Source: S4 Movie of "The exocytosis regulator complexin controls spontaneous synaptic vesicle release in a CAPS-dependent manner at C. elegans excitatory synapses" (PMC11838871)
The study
The authors compare worms lacking complexin (gene cpx-1), CAPS (gene unc-31) or both. They measure locomotion and body curvature, and record synaptic currents from body wall muscle, to ask how each protein acts at excitatory (acetylcholine) and inhibitory (GABA) neuromuscular junctions.

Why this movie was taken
It is one of a set of behaviour movies, one per genotype, including wild type. This one shows unc-31(e928) null mutants moving freely. It is a single panel of unlabelled worms, dark on a pale background, with no fluorescent marker; about 18 worms are in view. The clock at top left is in seconds and runs from 0.0 to 17.8 s in the usable frames; the movie is played at 4× speed. No scale bar is given. The methods describe 20 s recordings at 10 Hz of single L4 worms on agar plates with a thin bacterial lawn; since many worms are seen here, it is unsure whether those exact conditions apply.

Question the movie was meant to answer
What body posture and bending do unc-31 mutants show, and how do they move, when left undisturbed?

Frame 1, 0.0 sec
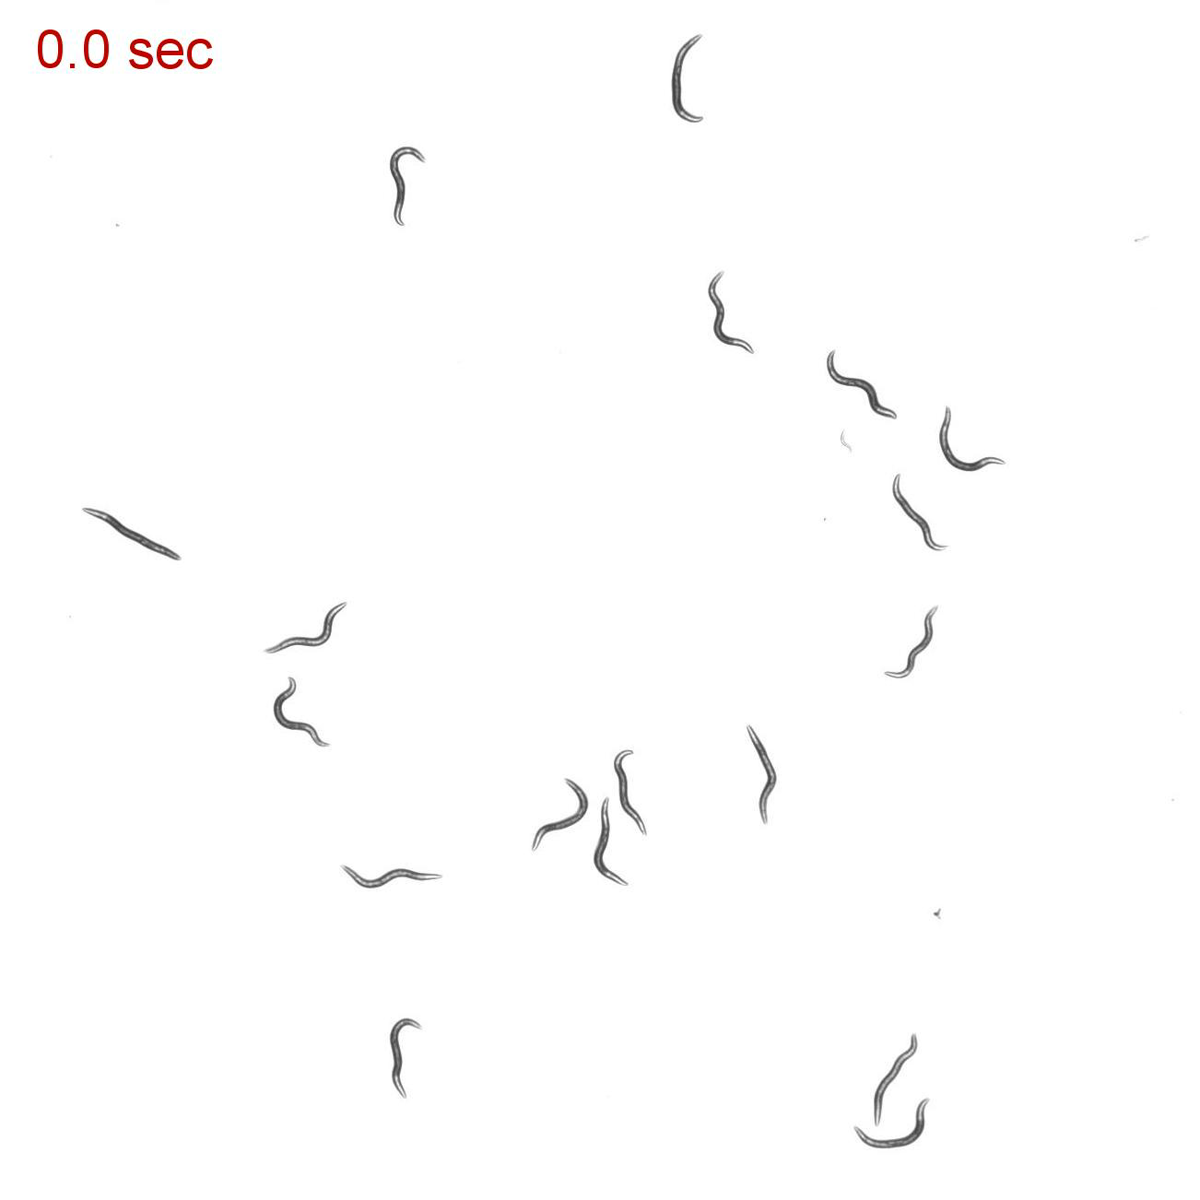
These worms' body shape is a readout of synaptic output onto muscle. A crawling C. elegans lies on its side, so its dorsoventral bends appear in the plane of view. Acetylcholine from excitatory motor neurons contracts body wall muscle on one side, while those neurons also drive GABA motor neurons that relax the opposite side. Alternating this along the body, with proprioceptive feedback, normally sends a bending wave that pushes the animal over agar. CAPS (UNC-31) is known to support dense-core vesicle exocytosis, and so the release of neuropeptides that set arousal and synaptic gain; how it acts at acetylcholine and GABA synapses is what the study asks. Here the null mutants test which postures and movements remain without it.

At the start, the mutants can still hold organised bends: most bodies form smooth S-shapes with alternating curves, so both muscle sides are being contracted regionally and there is no sign of general paralysis in a flaccid or rigid form. Posture varies, though: several animals hook sharply at one end, a few lie in a C, and one is nearly straight. One frame cannot tell a travelling wave from a frozen posture. From earlier work, unc-31 mutants are lethargic, so many of these bends are probably held rather than moving; the next frames will test that.

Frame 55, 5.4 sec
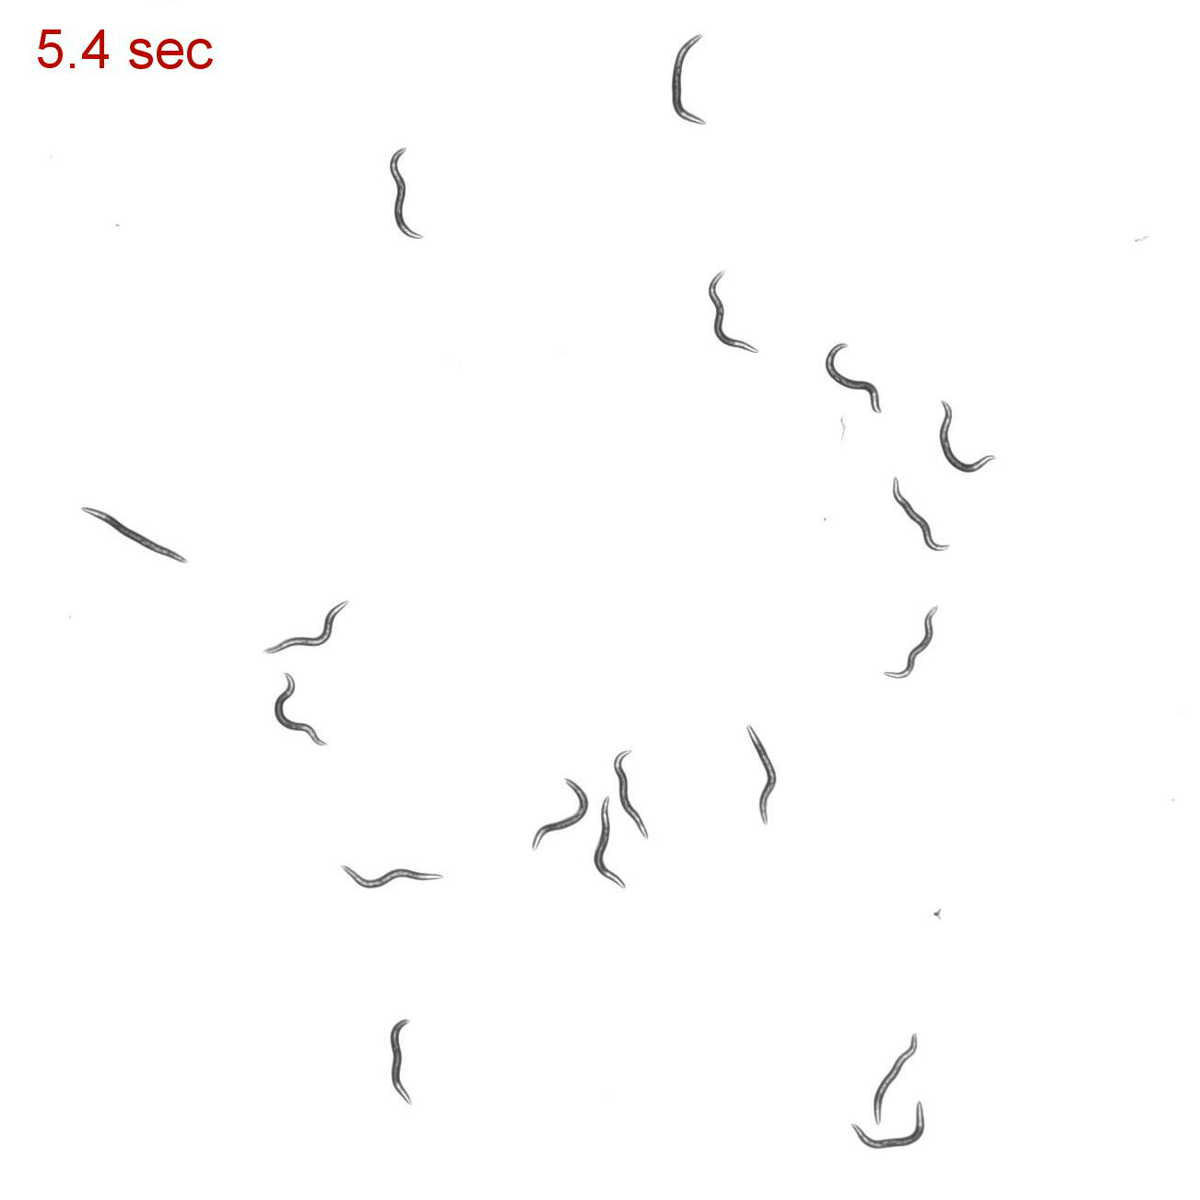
The mutants are largely pausing, and only a few propagate a bend. Fourteen of the 18 slide by less than about 0.05 body length in 5.4 s, supporting the guess that many bends are held. Holding need not mean sustained contraction, because the agar surface film can keep an idle body in its last shape.

The motor circuit can still run, though. The upper-left worm has drawn its hooked end back along its own track while the opposite, paler end extends into a new curve, a net shift of about 0.2 body length. In wild-type worms filmed the same way the paler end leads, so it is probably the head and this is forward crawling. The worm got slightly further by about 4.5 s and has just begun to slip back. Another worm, to its right, slides about 0.15 body length with its darker end leading and deepens the bend there, so it is probably backing up. Such track-following requires coordinated alternation of dorsal and ventral muscle.

The bottom-left worm also slides as a whole, by about 0.1 body length toward its paler end, and one near the right edge creeps less than that. The loss is therefore probably of drive to start or sustain crawling, consistent with reduced neuropeptide release, though weaker synaptic transmission could contribute.

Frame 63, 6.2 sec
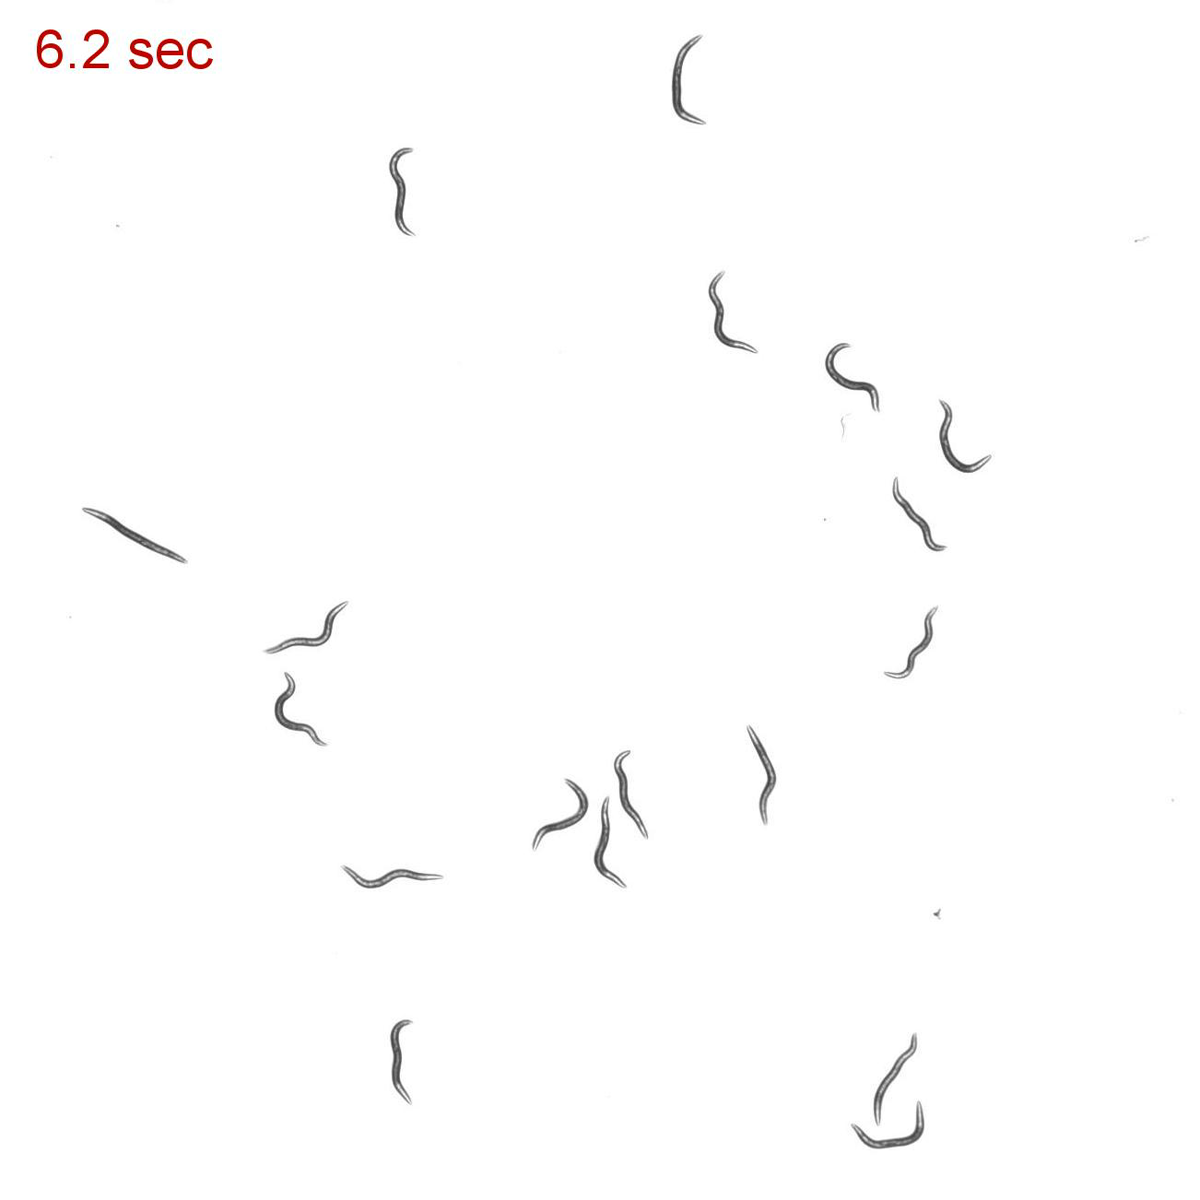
Most mutants stay paused through these 0.8 s, while one crawls, so the lack of movement is a matter of state in each animal and not a shared block on the motor circuit. The mover, the S-shaped worm at the upper left, has changed direction: it now slides toward its upper end, back along the track it had just laid. The upper end pushes into a tighter hook as the opposite end draws in along its own curve, by a little under a tenth of a body length. Because both ends shift together, the whole body is travelling, which requires coordinated alternation of dorsal and ventral muscle. The trailing end is the paler one, probably the head, so this is most likely a spontaneous reversal, with the tail leading.

The strongly hooked worm on the right creeps very slightly toward its hook, also with its darker end first. No other animal moves by more than about 0.02 body length.

The rest keep their bends, including the nearly straight animal. This fits weak arousal drive without CAPS-dependent peptide release, but movement alone cannot separate that from reduced synaptic transmission.

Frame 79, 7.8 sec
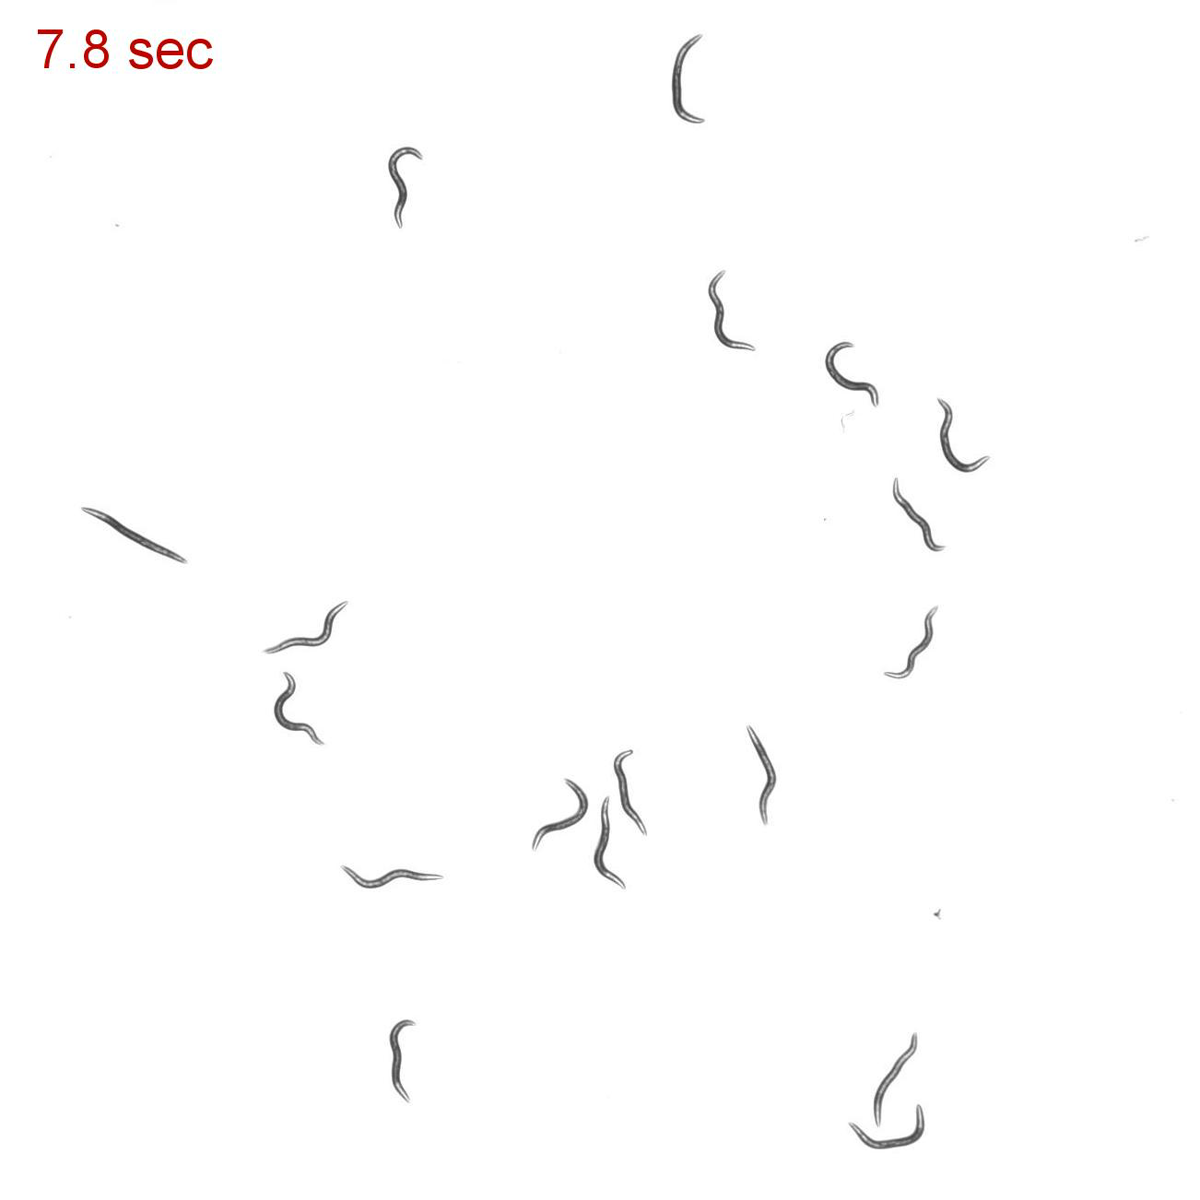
The same S-shaped mutant keeps backing up while most of its neighbours stay paused, so activity persists in the same individual rather than passing between worms. Its tail, probably the darker leading end, curls further round the hook, and the trailing end draws up into the place its own body just occupied, a shift of roughly 0.15 body length in 1.6 s. The bend lost at the trailing end and the curve extended at the leading end suggest that motor neurons are still passing the contraction-relaxation pattern along the body in order. At about 0.09 body length per second the bout is slow but within the range of average speeds of wild-type worms filmed the same way (about 0.07 to 0.22), so this animal's muscles and wave generator are not the main limit.

The strongly hooked worm creeps on toward its hook, drawing in its opposite end by about 0.05 body length. The hooked worm at the lower left and the right neighbour of the strongly hooked worm barely slide along their bodies. Most others, including the nearly straight worm, hold their shape. Long pauses around a near-ordinary bout suggest reduced locomotor drive, probably from lost neuropeptide modulation, though weaker acetylcholine or GABA release could also contribute.

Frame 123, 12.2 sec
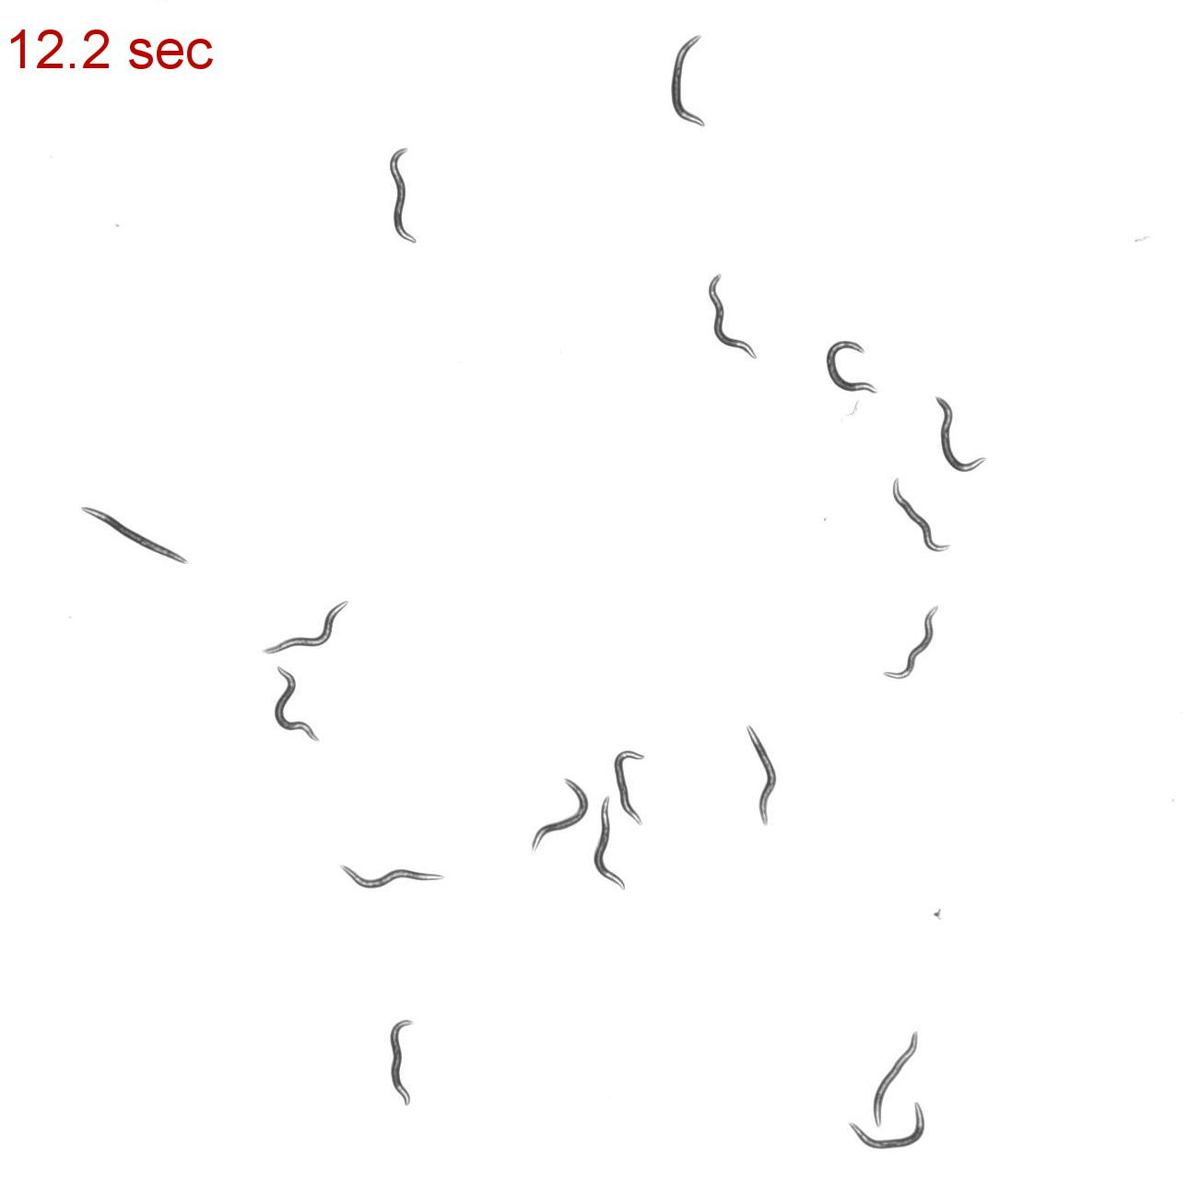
The mutant motor circuit can start and stop in both directions as well as propagate bends. The S-shaped worm at the upper left finishes backing and holds its hook for about 2 s. From about 10 s it moves out along its own track again: the hook opens while the opposite, probable head end extends and turns into a new curve, a net shift of about 0.2 body length. This is its second change of direction and probably a return to forward crawling. In other work, A-class motor neurons drive backward crawling and B-class motor neurons drive the body bends of forward crawling (PMC5780044), so both pathways probably still work without CAPS.

The strongly hooked worm keeps creeping toward its hook by about 0.1 body length, probably tail first, and straightens the bend at its trailing end. One of the central cluster slides by about 0.13 body length, and the lower-left hooked worm and the strongly hooked worm's left neighbour by about 0.06 to 0.07, so slow crawling is more widespread than the earlier short intervals suggested. Most others, including the nearly straight worm, barely change, which still fits low locomotor drive, without separating lost peptides from weaker synapses.

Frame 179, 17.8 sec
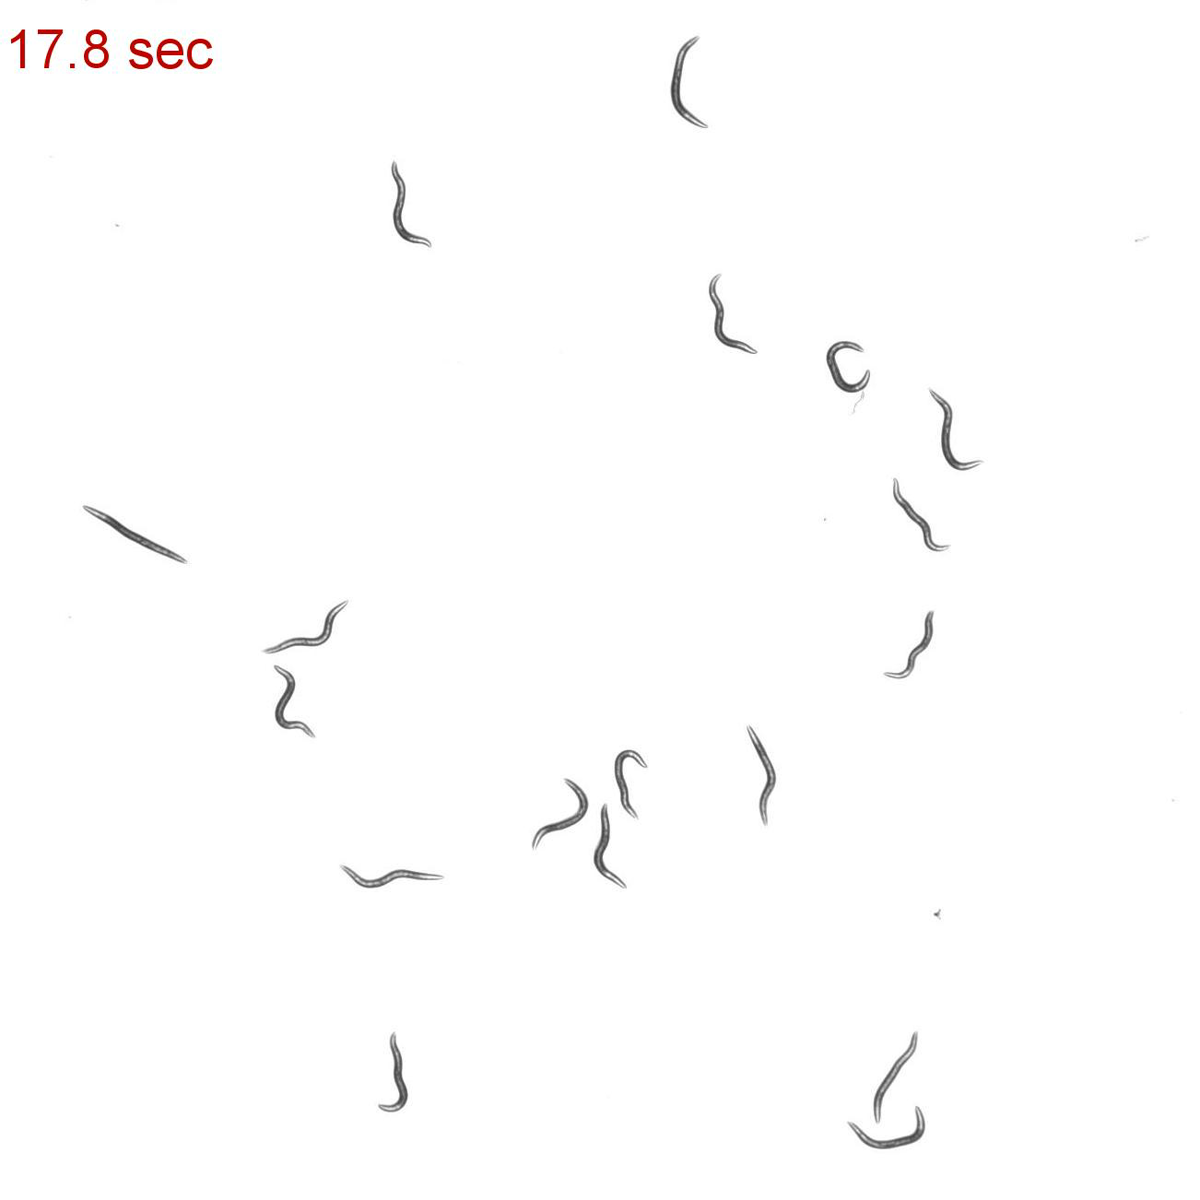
The mutants still produce slow, intermittent crawling. The upper-left worm continues forward, by roughly 0.15 to 0.2 body length. Its former hook straightens into a trailing tail while the probable head end bends further, so its motor circuit is still passing bends along the body.

The bottom-left worm, almost still over the previous interval, now moves further, by about a quarter of a body length toward its paler end, probably the head. Its old hook unbends and a new, opposite hook forms at the leading end, so both muscle sides can still take their turn. The strongly hooked worm stops creeping and curls its paler end inward until it almost closes a ring, but its other end stays put, so this is probably a deep head bend without crawling. Its right neighbour and one central worm slide slightly.

Many others, including the nearly straight animal, hold their posture. Muscle output is thus largely patterned but rarely sustained as crawling, probably through low peptide-dependent drive. In other work unc-31 mutants crawl very slowly and release less acetylcholine when stimulated, yet raising cAMP in their cholinergic neurons brings them to almost wild-type speed (PMC12088594), which fits a capable but under-driven circuit. Synaptic recordings are needed to separate lost drive from altered acetylcholine or GABA release.

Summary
C. elegans crawls when acetylcholine contracts muscle on one side of the body while GABA relaxes the other, and that pattern travels along the body as a wave. CAPS is known to support dense-core vesicle release, and so neuropeptide signals that raise arousal and synaptic gain.

At 0.0 s these mutants held organised S, C and hooked shapes, with one nearly straight. Across 17.8 s about two thirds of the 18 worms stayed in place with little shape change. Six slid along their own tracks by a net 0.15 to 0.4 body length. Taking the paler end as the head, as in wild type, the strongly hooked worm and its right neighbour crept tail first, the hooked worm until about 13 s and its neighbour throughout; the other four made net progress forward, less surely so for the lower-left hooked worm and the central one. The upper-left worm crawled forward to about 4.5 s, backed up until about 8 s, held its hook for about 2 s, then crawled forward again, so it switched direction twice. The circuit can therefore bend and switch, but probably lacks sustained drive.

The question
Undisturbed unc-31 mutants keep smooth, alternating bends, some sharply hooked, and they mostly pause or creep. Comparing 0.0 with 17.8 s shows the held postures best. The 5.4, 7.8 and 12.2 s frames show that the upper-left worm can crawl and switch direction, and 17.8 s shows the bottom-left worm exchanging one hook for an opposite one.

Against the wild-type companion movie the main difference is movement. The typical mutant slides at about 0.01 body length per second, the typical wild-type worm at about 0.12, and every wild-type worm tracked keeps sending bends along its body. Bending depth differs much less: average curvature is about 3.9 radians per body length in the mutants and 4.4 in wild type. The mutants vary more, from nearly straight to strongly hooked. With 18 and 11 worms from one movie each, a small difference in depth is not established. Whether lost peptides, acetylcholine or GABA release causes the lethargy cannot be read from behaviour alone.

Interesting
1. The bottom-left worm moves forward, slips back and moves forward again roughly when the upper-left worm does. A shared vibration or light stimulus could trigger this, but the link is weak: its slip is only about 0.05 body length, against more than 0.25, it restarts more than a second later, and sliding one record against the other gives as good a match at about one offset in seven. The still worms show no jolt as large as 0.01 body length. I am sure that the upper-left worm shuttles and think the pairing is probably chance. Controlled plate taps would test it.

2. The strongly hooked worm tightens into a near ring by 17.8 s, its probable head curling inward after a slow backward creep. It may be starting a sharp turn after a reversal, or one side of the head and neck muscle may be excited locally without a propagating wave. The posture is clear and the cause is a guess. Muscle calcium imaging with dorsal and ventral sides identified would separate these.

3. A faint, thin object beside that worm, about a third as long as the adults or late larvae around it, bends from one S or V shape to another and moves more than its own length, ending against the hooked worm's head. Active bending makes a young larva more likely than drifting debris. If it shares the genotype, drive may depend on age. Higher magnification and staged, genotyped larvae would test this.

